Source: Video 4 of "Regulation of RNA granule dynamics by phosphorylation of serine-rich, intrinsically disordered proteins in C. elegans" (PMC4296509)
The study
P granules are clusters of RNA and protein, without a membrane, found in the germline of the worm C. elegans. The authors study the MEG proteins, which are predicted to be largely disordered, and ask what they do in P granules in early embryos and where they sit.

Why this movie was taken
To follow a MEG protein and a known core P granule protein together in the same living cell. The caption says it shows the anterior of the P1 cell, the germline cell of the 2-cell embryo (the main text refers to zygotes); no mutation or RNAi treatment is stated. Three panels, left to right: GFP::MEG-3 (grey), mCherry::PGL-3 (grey; PGL-3 marks P granules), and the merge (MEG-3 green, PGL-3 red, overlap yellow). Spinning-disc confocal; each frame is a maximum projection of 8 planes 1 µm apart, one every 8 s. The printed clock (min:s) runs from 00:00 to 09:12. No scale bar or orientation of the crop is given.

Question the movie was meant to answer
How do the MEG-3 and PGL-3 signals in the granules behave over time, and do the two behave alike or differently?

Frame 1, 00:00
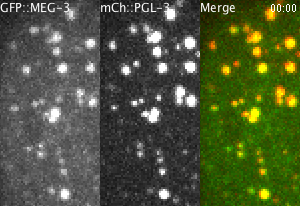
P granules are membrane-free condensates of RNA and protein that worm embryos pass down the germline. PGL-3 is a core component known from other work to form liquid-like droplets. MEG-3 is a largely disordered protein that, in later studies, binds RNA and forms a less dynamic phase at the PGL surface, helping stabilise the granule. In the zygote, the polarity kinase PAR-1 and the RNA-binding protein MEX-5 set up a gradient in which granules dissolve anteriorly and persist posteriorly, and P1 repeats this asymmetry before dividing. P1's anterior is thus where disassembly would be expected, and labelling both proteins tests whether they leave the granules together or in sequence.

For now the granules are assembled: PGL-3 marks many discrete bodies, large and small, and MEG-3 is concentrated in nearly all the large ones. The composition is not uniform, however. Some small granules hold PGL-3 with little detectable MEG-3, while a few faint foci are relatively MEG-3-rich. MEG-3 also shows a noticeable haze between granules, probably a soluble cytoplasmic pool, though background could contribute. The largest PGL-3 granules look saturated in this display, so early losses there could be hidden, and projection may make separate neighbours appear joined.

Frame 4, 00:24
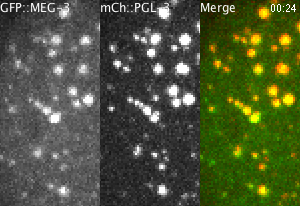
The granules are being moved and rearranged rather than dissolved: the large PGL-3 bodies persist over these 24 s, and MEG-3 travels with them. In the most striking case, a compact central cluster opens within the last 8 s into a beaded chain lined up with neighbouring small granules, and both proteins mark it. Local cytoplasmic flow or pulling by the cytoskeleton could draw adhering granules out this way, but neither is labelled. The beads differ in composition, with the end granule relatively MEG-3-rich and the others richer in PGL-3, so contact has not evened out their contents.

Elsewhere, one rounded PGL-3 body becomes two, and an elongated one resolves into a pair. This could be fission, or neighbours that overlapped in projection moving apart.

MEG-3 dims in several large granules whose PGL-3 still looks bright, but it rises in another. This is not yet evidence that MEG-3 leaves first, especially with PGL-3 saturated.

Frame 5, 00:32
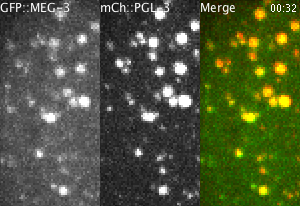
The chain of granules proves short-lived: within 8 s its two largest beads draw together into one elongated body bright for both PGL-3 and MEG-3, while the smaller beads are left behind as a separate pair carrying weaker signals of both. Surface tension in a liquid-like granule, or loose adhesion between granules, could let them link and part this quickly, with local flow doing the pulling. The elongated body has not rounded up, so true fusion is not shown; the beads may simply be touching or overlapping in projection. To one side, two large granules of a trio also come into contact yet remain distinguishable.

MEG-3 fades in several granules, including the topmost one and a vertical pair below it, more clearly than PGL-3 does. It holds steady or sharpens in others, however, and a few small PGL-3 granules also dim. With granules moving between planes 1 µm apart, this mixed pattern does not yet show sustained dissolution or MEG-3 leaving first.

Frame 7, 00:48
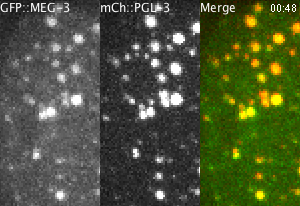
The granules keep touching and separating without blending, which argues for loose adhesion over rapid fusion. The elongated body from the chain resolves into two side-by-side beads within 8 s and is still two-lobed at 00:48, so its earlier joining was contact or overlap. An isolated granule below it also becomes a doublet that reorients, one lobe richer in PGL-3 and the other in MEG-3. These may be two granules coming together, or one whose domains were hidden by projection.

Loss from granules is becoming more plausible. In the trio, the two smaller members press into one elongated PGL-3 body while their MEG-3 weakens, yet the largest neighbour keeps strong MEG-3, so local changes are more likely than uniform bleaching. But PGL-3 also dims in some mid-sized granules, and a three-lobed cluster of small ones scatters into fainter foci. Dissolution may be starting, though focal drift remains possible, and saturated PGL-3 still prevents ordering the losses.

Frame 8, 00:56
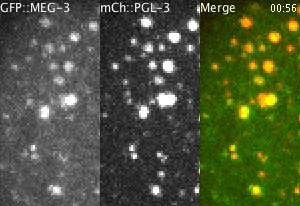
The granules keep regrouping, and the trio now shows contact without mixing. Its PGL-3 bodies close into one continuous, saturated mass, yet MEG-3 stays concentrated on the side of the formerly largest member, leaving the other side PGL-3-rich. Either the granules are only pressed together or overlapping, or their PGL-3 has joined while MEG-3, a less mobile component in later studies, has not redistributed. The neighbouring two-beaded body also becomes a single compact one, strong for both proteins, but it has come apart before, so fusion is unproven.

Further down, the isolated doublet separates into two distinct granules, each carrying both proteins, so its lobes were not purely MEG-3 and PGL-3 domains.

MEG-3 weakens further in the topmost granule and several below it, while the larger ones remain bright for PGL-3. Some mid-sized granules lose PGL-3 too, and the trio's main body and its neighbour keep strong MEG-3. This suggests uneven loss, probably early disassembly, though focal drift and PGL-3 saturation still obscure the order.

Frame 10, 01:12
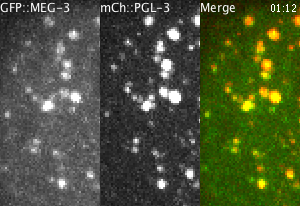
The granules again separate after close contact, which favours loose adhesion or overlap over rapid fusion. Within 8 s the trio's apparently continuous PGL-3 mass resolves into three lobes, so its PGL-3 had not fully merged at 00:56. By 01:12 two bodies remain visible; the third may have joined a neighbour or be hidden behind it. MEG-3 stays strong in the largest member and weak in its smaller partner.

Granules nearer the top briefly line up in a diagonal row, then a vertical chain forms beside it. There, a mid-sized granule moves against a large PGL-3-rich one but remains a distinct, relatively MEG-3-rich lobe. Flow or cytoskeletal forces probably align them.

The compact body beside the trio breaks into PGL-3 lobes and then regains a bright core with small satellites, while its MEG-3 stays concentrated. The isolated pair dims in PGL-3, but MEG-3 recovers in one large granule and persists in others, so sustained MEG-3-first loss is still not shown.

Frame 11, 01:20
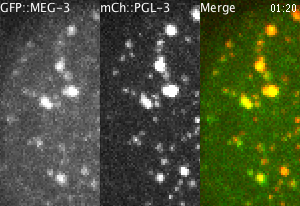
The granules keep associating, and the trio's remaining two bodies now form the most compact contact so far: PGL-3 and MEG-3 both fill one oval, and the MEG-3-poor side is no longer distinct. Fusion or overlap would look the same, and this group has separated before. The neighbouring compact body stretches into a short rod strong for both proteins, with small, mainly PGL-3 satellites beside it.

Several granules fade or disappear together within these 8 s, including the large, bright topmost one, while the dim flank widens. A large granule should not dissolve that fast, and the field as a whole barely shifts sideways, so this side of the cell is probably leaving the imaged planes. The MEG-3-rich lobe in the vertical chain dims in both proteins and becomes a faint tail. An isolated granule at the edge loses visible PGL-3 while faint MEG-3 remains, whereas a large lower granule keeps bright PGL-3 as its MEG-3 fades. Some small granules may be disassembling, but this step cannot show an order.

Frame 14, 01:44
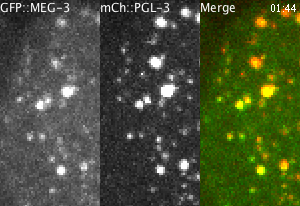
The granules still associate loosely, but the trio's remaining body is now the best candidate for fusion: its PGL-3 rounds up and stays in one piece for these 24 s, with MEG-3 concentrated throughout. Saturated PGL-3 could still hide a boundary. The neighbouring rod instead resolves into two beads that move apart, one relatively MEG-3-rich, so it was probably two adhering granules. The isolated cluster below likewise becomes two distinct foci, the fainter one richer in MEG-3.

MEG-3 falls relative to PGL-3 in the topmost large granule and in the large granule of the vertical chain, where it dips, partly recovers and dips again. The large lower granule, however, regains MEG-3, so its fading at 01:20 was not lasting loss. Some small foci hold MEG-3 with little PGL-3, including one that persists beside another lower granule. Composition therefore varies from granule to granule, and no shared order of disassembly is established.

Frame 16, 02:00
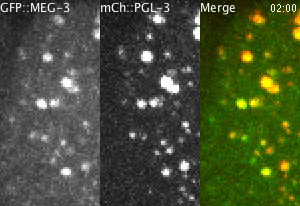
The granules still hold together without mixing, and the trio's remaining body now fails as a fusion candidate: it opens into two lobes by 01:52 and stays that way at 02:00. PGL-3 is bright in both, but MEG-3 is again strong in the larger lobe and weak in the smaller, as at 01:12. Its rounded shape at 01:44 was thus probably overlap or tight contact, correcting the earlier reading; a new arrival docking cannot be excluded. The rod's former beads move further apart, the MEG-3-rich one keeping its identity, while small, mainly PGL-3 foci gather beside the other.

The large granule of the vertical chain regains MEG-3 as its small companion detaches, so its dip was not lasting loss. The topmost granule remains MEG-3-poor.

The smallest foci are less stable. Several near the dimmer flank of the field weaken in both proteins, and an isolated low one disappears from both within 8 s. Small granules may be dissolving first, though the speed also fits drift out of the imaged volume.

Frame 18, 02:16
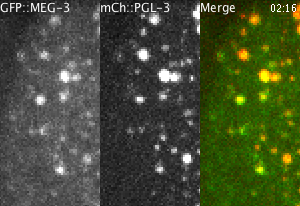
The granules are persisting unequally, and PGL-3 is already being lost ahead of MEG-3 in one of them. The lowest bright granule, isolated and in view since 00:00, has lost about a third of its PGL-3 signal by now, gradually, while its MEG-3 is down only about a tenth. Defocus should dim both, so PGL-3 is probably leaving.

The trio's remaining body is two adhering granules. Its smaller lobe pivots around the larger and the PGL-3 contact narrows to a neck, with MEG-3 still strong in one lobe and weak in the other. That supports touching without mixing. Granules shift farther on the side away from the dim flank than near it, so differential cytoplasmic flow is probably turning such pairs.

The rod's former beads also lose PGL-3 more clearly than MEG-3, and the small PGL-3 foci around one bead largely disappear. In the isolated pair, the PGL-3-richer member fades between 02:08 and 02:16 while its partner keeps some MEG-3. The large granule of the former vertical chain does the opposite, losing MEG-3 while PGL-3 stays saturated, although it has recovered before, so no single order holds yet.

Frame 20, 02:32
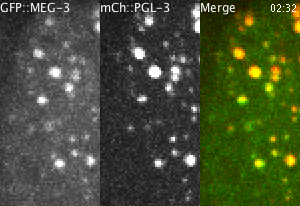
The trio's last two bodies now come apart, confirming that they were adhering rather than fusing. The neck in PGL-3 breaks by 02:24, the larger granule keeps its strong MEG-3, and the smaller remains MEG-3-poor, so prolonged contact did not equalise them. By 02:32 the smaller one is itself two-lobed, through either a new contact or an unmasked overlap. The nearby former rod bead drifts up to the large granule with a faint tail, then moves away still relatively MEG-3-rich, again without mixing.

MEG-3 recovers in the large granule of the former vertical chain and in the large lower granule, so their earlier dips were not one-way loss. A small lower granule also seems to dim and recover in PGL-3, which suggests that movement through the imaged planes causes some fading.

Near the dim flank, a faint MEG-3 focus disappears. In the isolated pair, the MEG-3-richer member loses most of its PGL-3 while its MEG-3 becomes diffuse. That could be dissolution, with MEG-3 outlasting PGL-3, or defocus.

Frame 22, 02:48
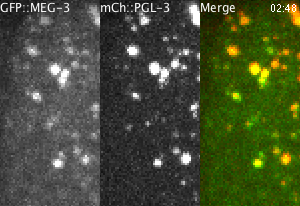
The granules exchange partners again, and one contact may now be moving MEG-3 between them. The trio's smaller, two-lobed body splits by 02:40: its lower lobe lines up with the MEG-3-rich former rod bead in a short chain, while the MEG-3-poor upper lobe is left aside with small, mainly PGL-3 satellites. By 02:48 the chain abuts the large granule, its boundaries still visible. The lobe that was weak in MEG-3 is now bright, so it may have gained MEG-3 by contact, but reordering of overlapping beads or better focus would look the same.

At the crop edge, two very large PGL-3-rich bodies, separated by a narrow gap at 02:32, drift into view joined end to end. Their contact is new, and both carry MEG-3.

MEG-3 falls in the large granule of the former vertical chain and becomes diffuse in the topmost one, while PGL-3 stays bright; the former has recovered before. Two small granules above the lower group fade in both proteins by 02:48, consistent with dissolution or drift. In the isolated pair, a small PGL-3 focus reappears beside diffuse MEG-3, weakening the earlier suggestion that it was dissolving with MEG-3 outlasting PGL-3.

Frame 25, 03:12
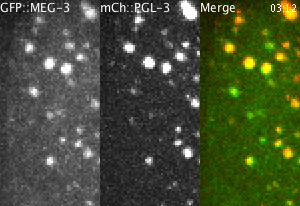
One isolated granule now loses PGL-3 ahead of MEG-3, the clearest such case so far. It is the rod bead that stayed behind on the dim-flank side: its PGL-3 falls by about half in 24 s, to a faint spot, while MEG-3 stays compact and bright. Defocus should dim both, so PGL-3 is probably leaving and MEG-3 remaining, as expected if MEG-3 is less mobile; mCherry bleaching could contribute. The isolated pair also keeps weak MEG-3 with little PGL-3, and a small MEG-3 focus, nearly PGL-3-free, separates from a lower granule.

The two large bodies that joined at the crop edge come fully into view as one elongated, PGL-3-saturated body with MEG-3 throughout. Unlike the trio, it stays continuous while shortening, so it is a candidate for true fusion.

The short chain detaches from the large granule and becomes one rounded body strong for both proteins, shedding a faint focus. Its beads may have fused, or the lower one may have shrunk. The MEG-3-poor lobe left aside gradually gains MEG-3. The large granule of the former vertical chain regains MEG-3 again. The two small granules above the lower group brighten again, so their fading at 02:48 was not dissolution.

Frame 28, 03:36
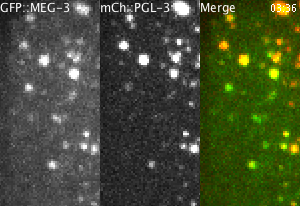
PGL-3 is leaving some smaller granules before MEG-3, and a second case now stands out. The isolated granule below the former trio keeps a compact MEG-3 focus while its PGL-3 fades to a faint haze. In the isolated granule beside the lower group, PGL-3 falls by about a third in the last 16 s, much more than MEG-3, which stays bright. The isolated pair and the small MEG-3 focus are now nearly PGL-3-free. Defocus should dim both proteins, and uniform mCherry bleaching fits poorly because a small granule nearby stays bright for PGL-3. Probably PGL-3 dissolves into the cytoplasm while a less mobile MEG-3 assembly remains.

This order is not universal: the large granule of the former vertical chain loses MEG-3 again under saturated PGL-3, a swing it has reversed before.

The joined edge bodies contract into one broad oval within a minute of contact, with no neck left in either protein. This is the best fusion candidate so far, although saturated PGL-3 or overlap could hide a boundary. By contrast, a MEG-3-rich, PGL-3-poor focus meets a PGL-3-rich granule and the lobes stay distinct. Another bright granule at the edge slides out of the crop rather than dissolving.

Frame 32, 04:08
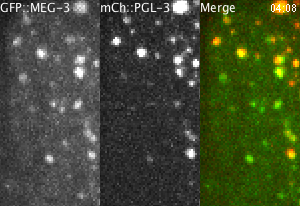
PGL-3 is leaving the smaller granules ahead of MEG-3, and the best case continues. In the isolated granule beside the lower group, PGL-3 drops to a trace over 32 s while MEG-3 stays compact. Small granules elsewhere keep bright PGL-3, so mCherry bleaching alone is unlikely. The isolated pair, now almost PGL-3-free, spreads into two small MEG-3 foci. Probably a MEG-3 assembly outlasts the PGL-3 liquid, as fits its lower mobility in later studies.

MEG-3 retention may be temporary: the isolated granule below the former trio, which lost PGL-3 earlier, now has dim, broadened MEG-3. This could be delayed MEG-3 disassembly, though its blurred outline also suggests defocus.

Large granules are starting to lose PGL-3 too. The trio's former largest granule and that of the former vertical chain keep saturated cores but each lose about a fifth of their total PGL-3 in 32 s, with similar losses of MEG-3, so no order shows there. The body that formed from the short chain loses about a quarter of its PGL-3 while its MEG-3 stays strong.

The joined edge pair has rounded up and remains one body, as fusion would predict. The MEG-3-rich focus that met a PGL-3-rich granule instead parts from it by 03:44.

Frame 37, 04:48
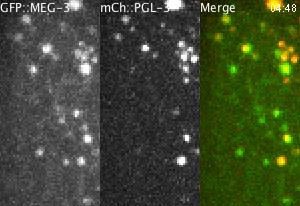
PGL-3 loss spreads to the large granules, and MEG-3 again proves the longer-lasting component. The trio's former largest granule, now isolated nearer the dim flank, loses about a third of its PGL-3 in 40 s while its MEG-3 is unchanged. The isolated granule below it regains a compact, bright MEG-3 focus while PGL-3 stays barely detectable, so its blurred MEG-3 at 04:08 was probably defocus rather than delayed disassembly. The isolated granule beside the lower group loses its last visible PGL-3, yet its MEG-3 remains, though dimmer. One of the two small MEG-3 foci becomes diffuse only in the last 8 s, which is too brief to call disassembly.

Not every granule follows this order so cleanly: the large granule of the former vertical chain, close to the upper dim flank, loses more than half of its PGL-3, but its MEG-3 weakens and spreads too.

Two small granules above the large lower one draw together by 04:24 and stay as one compact body, brighter in both proteins. This may be fusion, but better focus or tight overlap remains possible. In the upper cluster, granules crowd together while the MEG-3-rich member stays distinct from its PGL-3-rich neighbours.

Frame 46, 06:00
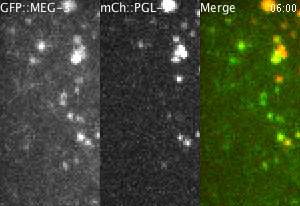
PGL-3 loss continues in the large granules, and MEG-3 also starts to disappear from granules already stripped of PGL-3. The large lower granule shrinks from saturated PGL-3 to a trace in about a minute, with MEG-3 fading as well. The trio's former largest granule, nearest the upper dim flank, loses more than half of its remaining PGL-3 but only about a sixth of its MEG-3. The compact body above the lower group also loses PGL-3 and keeps strong MEG-3. A small PGL-3-rich granule below the upper cluster stays bright, arguing against uniform mCherry bleaching.

The isolated granule beside the lower group, which lost PGL-3 early, loses its compact MEG-3 by 05:20. This fits two steps, PGL-3 dissolving before a slower MEG-3 assembly, though focal drift remains possible.

From about 05:12 to 05:44, MEG-3 foci, most nearly PGL-3-free, line up in a beaded, curved row that runs to the compact body. They may be following the edge of an unlabelled structure, such as a nucleus or cytoskeletal array, but nothing here marks one. The paired small MEG-3 foci sharpen again within it, so their diffuseness was temporary.

The upper cluster packs tightly, yet MEG-3 stays concentrated on one side, so mixing remains incomplete.

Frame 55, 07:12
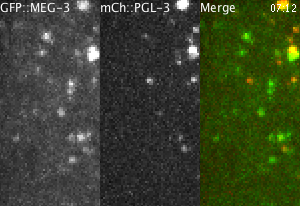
PGL-3 has largely left the small granules, while many MEG-3 foci persist over these 72 s, strengthening the case that the two proteins disassemble on different timescales. The MEG-3-rich granule nearest the upper dim flank keeps a compact MEG-3 focus as its PGL-3 falls to a trace. In the lower pair, PGL-3 also drops markedly, most clearly in the MEG-3-rich member. Probably a low-mobility MEG-3 assembly remains after PGL-3 dissolves.

Several nearly PGL-3-free MEG-3 foci align into a string by 06:40, then break into a pair and separate foci by 06:56. Whatever aligns them therefore does not need much PGL-3; cytoplasmic flow or cytoskeletal forces could do it.

One small granule is an exception: it travels from below the upper cluster toward the dim flank, still PGL-3-rich with little MEG-3. So PGL-3 is not lost everywhere by bleaching, and granules do not all follow one sequence.

The upper cluster becomes more compact while shifting toward the crop edge; MEG-3 remains biased to one side, so complete mixing is not shown.

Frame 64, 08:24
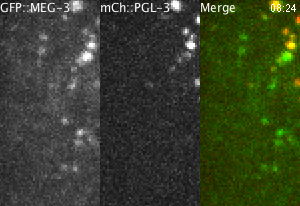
PGL-3 is now almost confined to the upper cluster and the large body formed from the edge pair, while MEG-3 foci persist across a wider area and fade more slowly. The lower group, about as far from the dim flank as the upper cluster, loses its last clear PGL-3 by about 07:44 yet keeps several compact MEG-3 foci, so distance from that flank alone does not set survival. Even the large edge body shrinks in PGL-3, by about a quarter, with little change in MEG-3. The foci near the upper dim flank, stripped of PGL-3 earlier, now dim in MEG-3 too, probably because the MEG-3 assembly is slowly disassembling, though GFP bleaching could contribute.

The small PGL-3-rich exception fades to a trace without leaving a MEG-3 focus, so it was delayed rather than spared. Granules with little MEG-3 can therefore probably dissolve without a visible MEG-3 remnant.

The compact upper cluster opens into a chain by 07:28, then shows a bead rich in both proteins beside one rich in MEG-3, confirming incomplete mixing. By 08:24 the MEG-3-rich bead has weak PGL-3 but bright MEG-3, while its neighbour keeps strong PGL-3. This difference argues against uniform mCherry bleaching and suggests PGL-3-first loss in a large granule.

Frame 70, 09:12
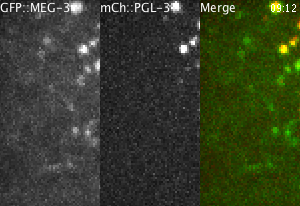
The P granules end the movie in two states: a few bodies in the upper part of the field, away from the dim flank, hold nearly all the clear PGL-3, while the rest persist only as MEG-3 foci. The bead rich in both proteins and its MEG-3-rich neighbour stay in contact until about 08:48, then separate. The first keeps saturated PGL-3 and strong MEG-3, while the second moves to the crop edge with only weak PGL-3, so contact again did not equalise them. The large body formed from the edge pair is still bright in both, but its PGL-3 is now much smaller than when it rounded up, so even survivors are not all untouched. The small foci trailing below lose most of their PGL-3 but retain MEG-3. A PGL-3-rich granule at the edge probably leaves the crop rather than dissolving.

MEG-3 is now declining too: the lowest foci become a faint string and the isolated focus above the lower group dims. Slow disassembly is probable, but the MEG-3 haze has also fallen steadily rather than rising, so bleaching may contribute. Overall, the proteins share granules but behave differently, with PGL-3 usually leaving before a longer-lasting MEG-3 assembly.

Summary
P granules are condensates of RNA and protein. In other work, PGL proteins form a liquid-like phase and MEG-3 a low-mobility assembly on its surface (PMC11266749), while PAR-1/MEX-5 polarity favours dissolution anteriorly (PMC5262379). Here, in the anterior of P1, PGL-3 and MEG-3 shared most large granules at 00:00, in varying proportions. Until about 02:48 the granules mainly moved, touched and separated, and many apparent losses reversed or reflected changes in the imaged planes. PGL-3-first loss began quietly in that period: by 02:16 the lowest bright granule had lost about a third of its PGL-3 but only a tenth of its MEG-3. From 03:12 other smaller granules followed, and from about 04:00 large ones. The trio's largest granule, followed to the end, kept about a fifth of its PGL-3 but two-thirds of its MEG-3 at 06:00, and almost no PGL-3 but about a third of its MEG-3 at 09:12. The lower group lost its last clear PGL-3 by about 07:44. At 09:12, bright PGL-3 remained in only a few bodies, most still rich in MEG-3. Probably PGL-3 dissolves first, leaving a slower MEG-3 assembly, with local cytoplasm influencing the timing.

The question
MEG-3 and PGL-3 begin in the same granules but behave differently: PGL-3 usually leaves first, and MEG-3 remains as foci that fade later. Across the field, granule PGL-3 signal fell by about two-thirds by 04:48 while MEG-3 fell by about a quarter; by 09:12 the losses were nearly 90% and two-thirds. The movie answers this clearly for the usual order, but only partly for timing and mechanism. Neighbouring granules that keep bright PGL-3 argue against uniform mCherry bleaching. The haze of both proteins falls steadily, however, so bleaching probably contributes to the late MEG-3 decline. Display saturation hides early losses in the largest granules, focal drift and granules crossing the crop edge affect the totals, and some granules lose both proteins nearly together.

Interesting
1. Granules often touch for tens of seconds yet keep different MEG-3:PGL-3 ratios, as in the trio that separates by 02:32. Two very large bodies at the crop edge instead join by 02:40, round up by 03:44 and stay one, as fusion would predict. A companion light-sheet movie of the zygote posterior shows two granules containing both proteins fusing over roughly half a minute, so fusion is possible. A MEG-3 coat may limit, but not prevent, coalescence. Confidence is moderate, because projection can mimic contact. Fast 3D imaging with photoconverted PGL-3, in wild type and *meg-3 meg-4* mutants, would test exchange.

2. MEG-3 foci nearly free of PGL-3 line up in a curved, beaded row around 05:12-05:44, in a string around 06:40, and in a faint string at 09:12. MEG-3 assemblies may adhere or follow a shared structure, such as a nuclear edge, or flow. Confidence is low to moderate. Co-imaging actin, microtubules, nuclear envelope, endoplasmic reticulum and flow tracers, with acute cytoskeletal perturbation, could distinguish these.

3. One small granule with little MEG-3 keeps PGL-3 until after 07:12, then fades without a MEG-3 remnant, while MEG-3-rich granules nearer the dim flank lose PGL-3 minutes earlier. MEG-3 content alone may not set PGL-3 lifetime. Confidence is low, since this is one granule that could have left focus. Tracking many granules in 3D by size, position and composition, with unsaturated intensities, would test this.

